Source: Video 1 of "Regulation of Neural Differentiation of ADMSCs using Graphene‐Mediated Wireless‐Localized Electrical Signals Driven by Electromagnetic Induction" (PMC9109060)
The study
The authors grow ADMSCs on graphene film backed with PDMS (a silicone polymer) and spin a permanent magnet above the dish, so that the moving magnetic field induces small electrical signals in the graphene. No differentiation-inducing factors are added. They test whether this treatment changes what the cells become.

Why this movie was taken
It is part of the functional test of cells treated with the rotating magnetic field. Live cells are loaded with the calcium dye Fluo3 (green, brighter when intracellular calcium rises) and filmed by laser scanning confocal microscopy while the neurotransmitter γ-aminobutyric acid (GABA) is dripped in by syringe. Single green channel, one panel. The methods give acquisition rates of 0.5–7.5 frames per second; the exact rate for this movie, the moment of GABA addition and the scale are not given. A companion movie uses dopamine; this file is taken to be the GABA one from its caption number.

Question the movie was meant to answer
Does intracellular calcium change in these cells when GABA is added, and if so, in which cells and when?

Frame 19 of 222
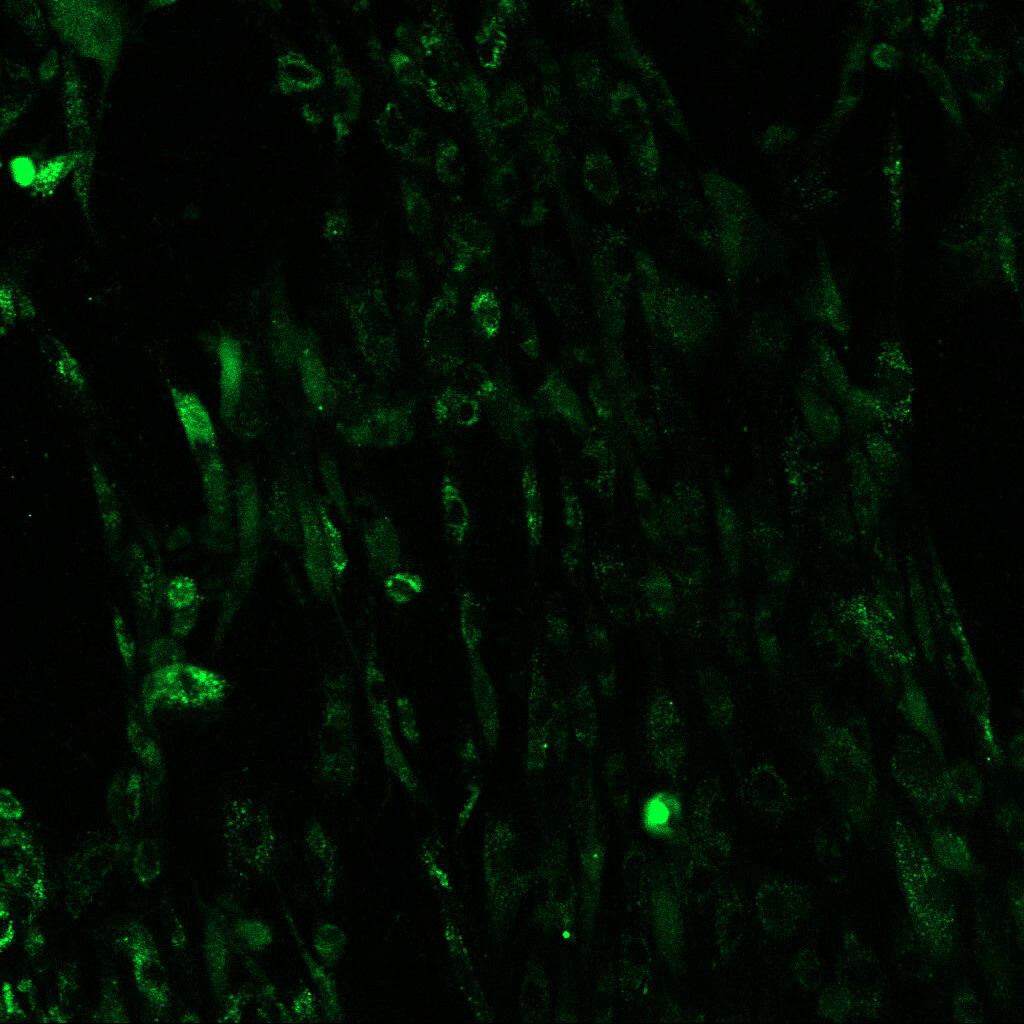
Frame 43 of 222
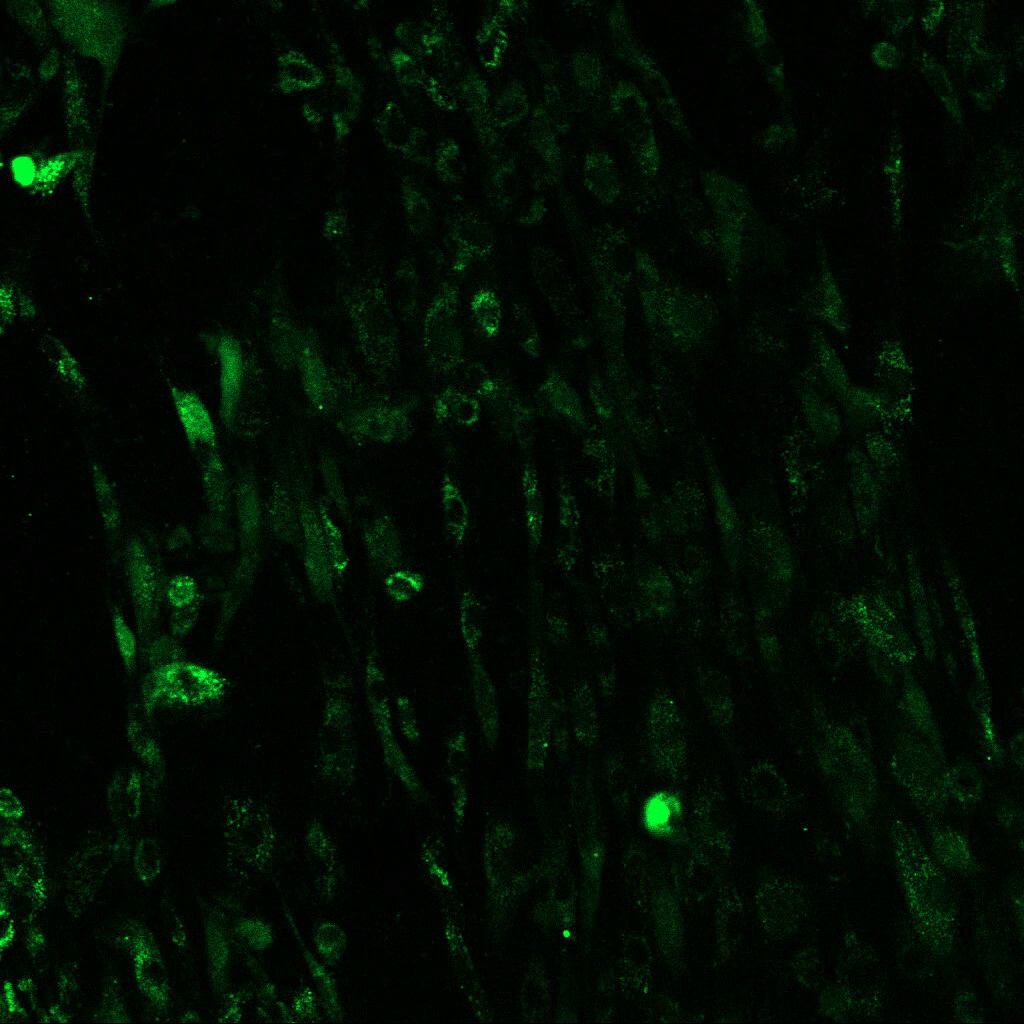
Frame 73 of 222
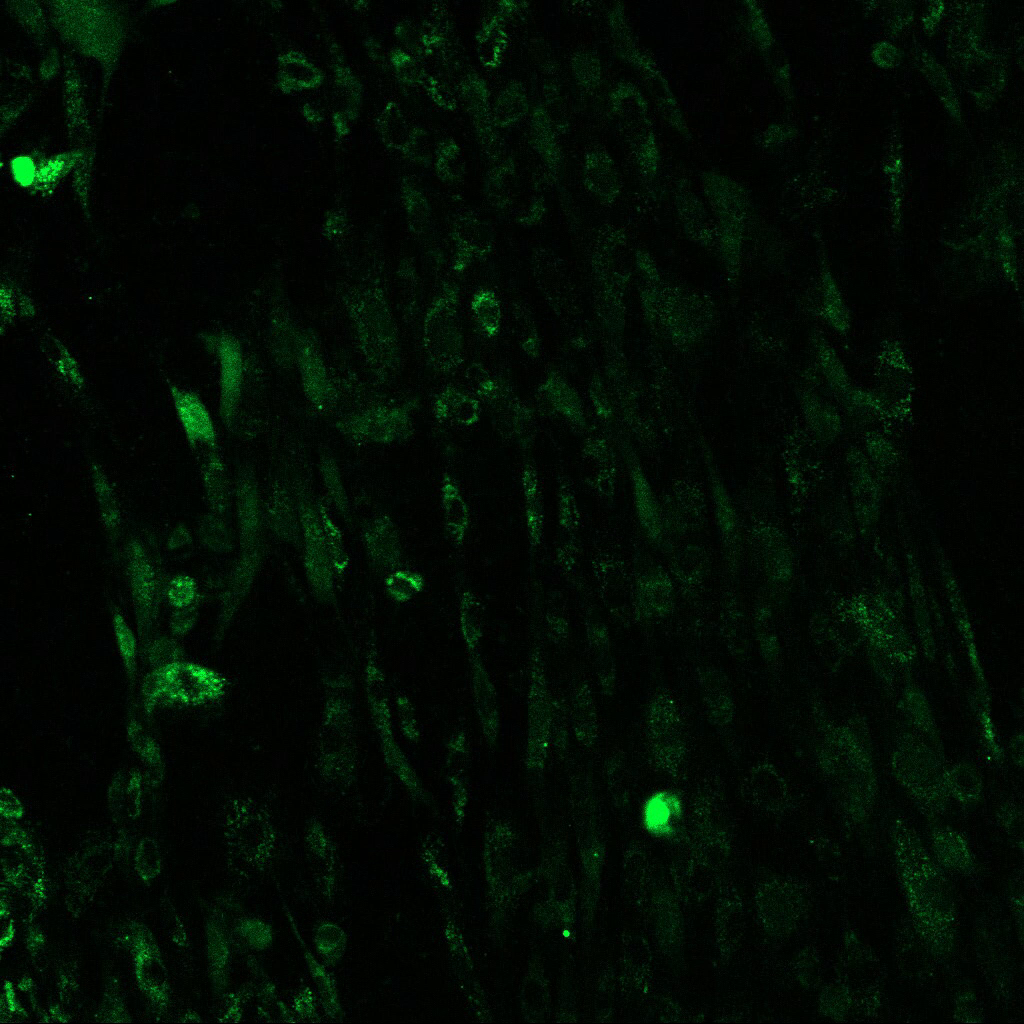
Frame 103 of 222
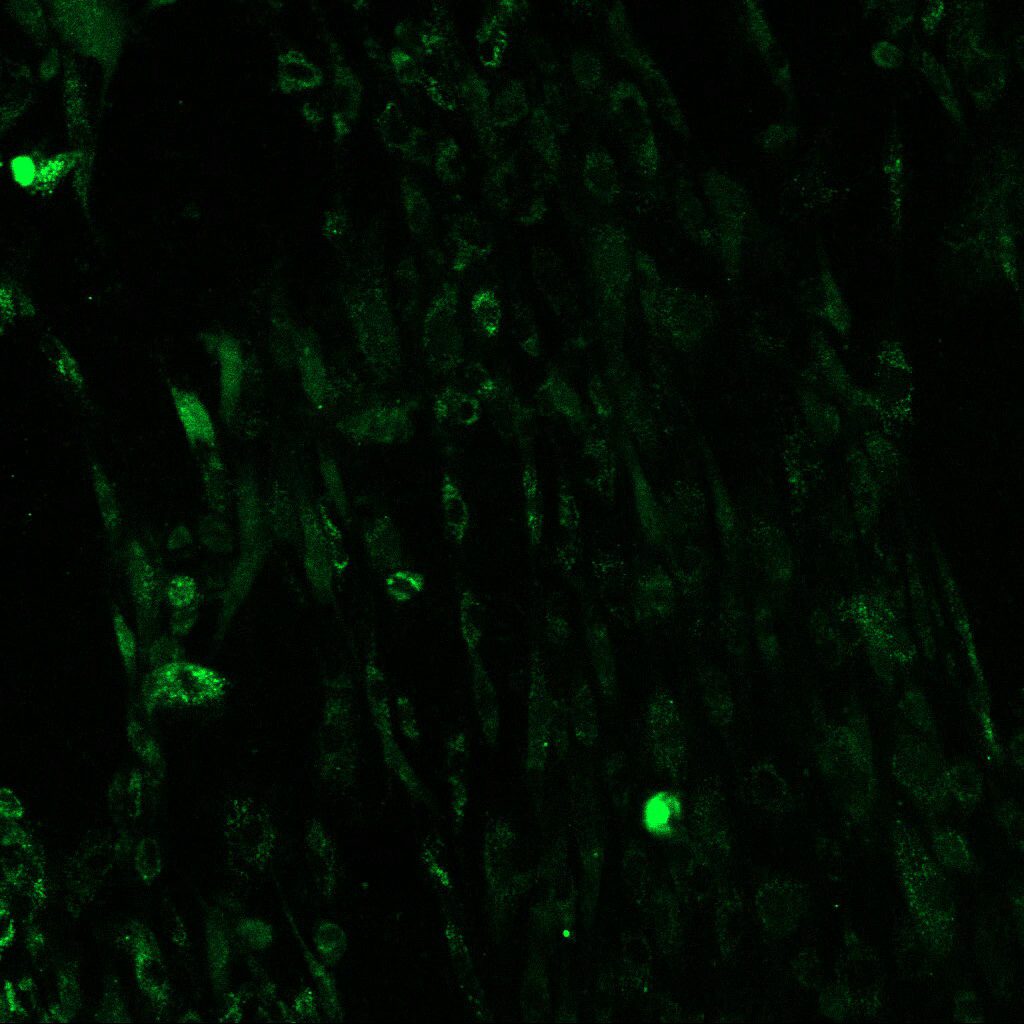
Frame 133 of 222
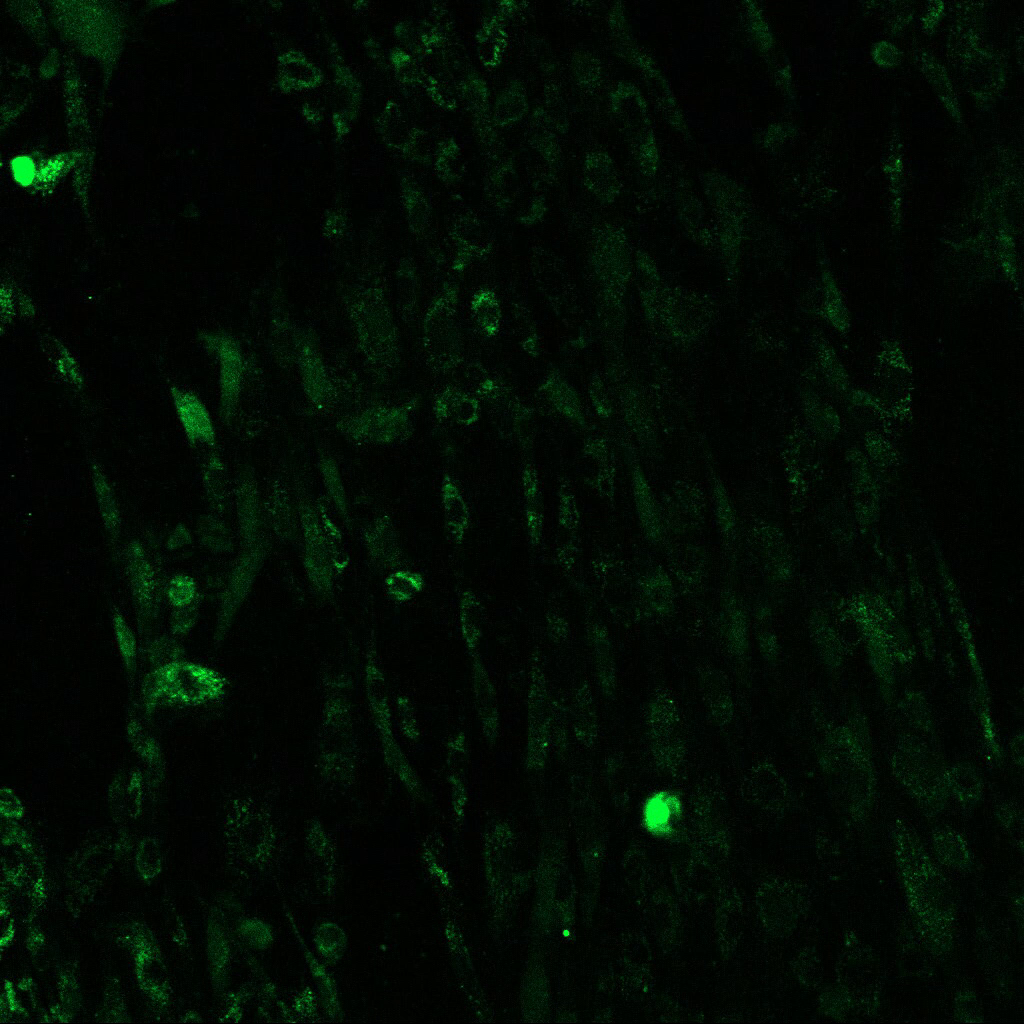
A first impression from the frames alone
One-shot, unsynchronized calcium rises continue long after the mechanical jolt has ended. The frames show cells filling smoothly with Fluo3 one at a time, starting at frame 19 and continuing to the last image, while the layer is still and neighbours do not follow. A bath-applied agonist acting directly on receptors would usually recruit cells within a short window, or in an order set by diffusion. The long spread of onsets instead suggests variable thresholds, slow delivery, secondary signals or spontaneous oscillation (inference). Undifferentiated stromal cells are known to show spontaneous transients, so a single event per cell may only reflect a short movie.

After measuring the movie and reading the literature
Scattered cell calcium flashes outlast the GABA drip
In one film of stem cells given GABA, 36 separate cells lit up with calcium one by one over about 40 seconds after the dish stopped moving, most of them early, but with no control drip and only about 3 seconds of film beforehand it cannot be told whether GABA, the disturbance or spontaneous activity caused it.

The decisive tests cannot be run: there is no vehicle drip, blocker, untreated field or long baseline among the two movies. The cause of the calcium rises in this film is therefore untested.

What is seen is modest but real. The file holds 37 distinct images, each repeated six times, about 55 s at the 1.5 s spacing of Fig 5C. The sheet shifts at images 2-4 and settles only by image 7, so the first reader was wrong that it is still from frame 19. From image 7 on, 36 cell-sized rises out of 289 measured regions survive screening by eye; they climb over a few images and decay over tens of seconds while the rest of the crop stays steady. The same measurement recovers the cell plotted in Fig 5. The automatic detectors alone were unconvincing (71 against 35 inverted hits), so the number depends on one unblinded screen.

The rises are spread out but not evenly: 16, 7, 6, 3 and 4 per nine seconds (p=0.0006). A raised rate that falls back is what a stimulus, or a disturbance, over a background would give. There is no x, y or point-source order, so neither a diffusion front nor the 'orientational' spread stated in the paper is seen. Neighbours within about 95 um fire close together more often than chance over the whole list (21 pairs against 11), but from image 8 on the excess is 10 against 6.9 (p=0.12). Local coupling is thus not established, and a shared jolt is an equal explanation. The first reader's independence holds for later events in the sense that no dependence is shown.

Was the activity there before GABA? Thirteen regions fall from image 1, but two drop with the jolt and four fall in a straight line like bleaching, leaving about seven that resemble the tail of an earlier transient. That hints at spontaneous firing and does not prove it. The dopamine film has only a few convincing events, and its plotted cell rises before the arrow.

Published work makes the ordinary reading likely. Undifferentiated adipose stromal cells answer GABA and dopamine (PMC10889231), oscillate spontaneously (PMC8533133) and respond all-or-nothing to noradrenaline in a small fraction (PMC5011778). Staggered transients are thus no evidence for neurons or impulse conduction. What remains new is only the onset distribution in one field. A long baseline, vehicle drip, GABA-receptor blockers and an ATP scavenger would decide.

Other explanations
(1) GABA on receptors with cell-to-cell threshold and delay, about 20%. For: undifferentiated primary ADMSCs answer GABA with calcium rises (PMC10889231); falling onset rate. Against: no vehicle or blocker; some regions may be active before addition. (2) Mechanical or osmotic effect of the drip ('0.5 m' in the Methods text, probably molar) or ATP released by it as sole cause, about 18%. For: jolt coincides with the plotted GABA arrow; near-pair excess is strongest just after the jolt; particles keep drifting. Against: no control; 20 of 36 onsets come more than 9 s after the layer settles. (3) Directed network conduction, the authors' reading, <5%. Against: no x, y or source order, seconds-slow events, most neighbours silent; near-pair excess does not survive from image 8 on. (4) Motion or focus artefact for the screened events, <3%; single cells change while the rest of the crop is steady. It is likely for many automatic hits at images 3-6.

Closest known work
Nearest: PMC10889231 (opened, passages): primary and immortalized adipose MSCs, not neurally induced, answer GABA and dopamine with calcium rises in a portion of cells. Same cell type and agonists; differs in reporting percentages, with no onset spread in the passages read. PMC8533133 (opened, passages): almost all undifferentiated ASCs oscillate spontaneously at 7-14 days, <50% at 21 days; no agonist. PMC5011778 (opened, passages): only 6.9% of adipose MSCs answer noradrenaline, mostly all-or-nothing. PMC4203723 (opened, passages): about 81% of hMSCs on glass oscillate; stretch starts oscillation in silent cells. PMC4387530 (opened, passages): urothelial cells given ATP include delayed and absent responders. Source PMC9109060. Left as new: only the onset-time distribution in this film (16, 7, 6, 3, 4) and the lack of the directional order the authors state.

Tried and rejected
Watershed-region detector: many hits during the jolt and similar inverted counts. Unfiltered step detector: 258 v 269 inverted. x/y and point-source ordering: none. Local coupling: significant over the whole screened list, but lost when early events are removed and mostly absent in the unscreened list, so withdrawn as a firm result. Pre-addition activity in 13 regions: narrowed to about 7. Drifting particles excluded.

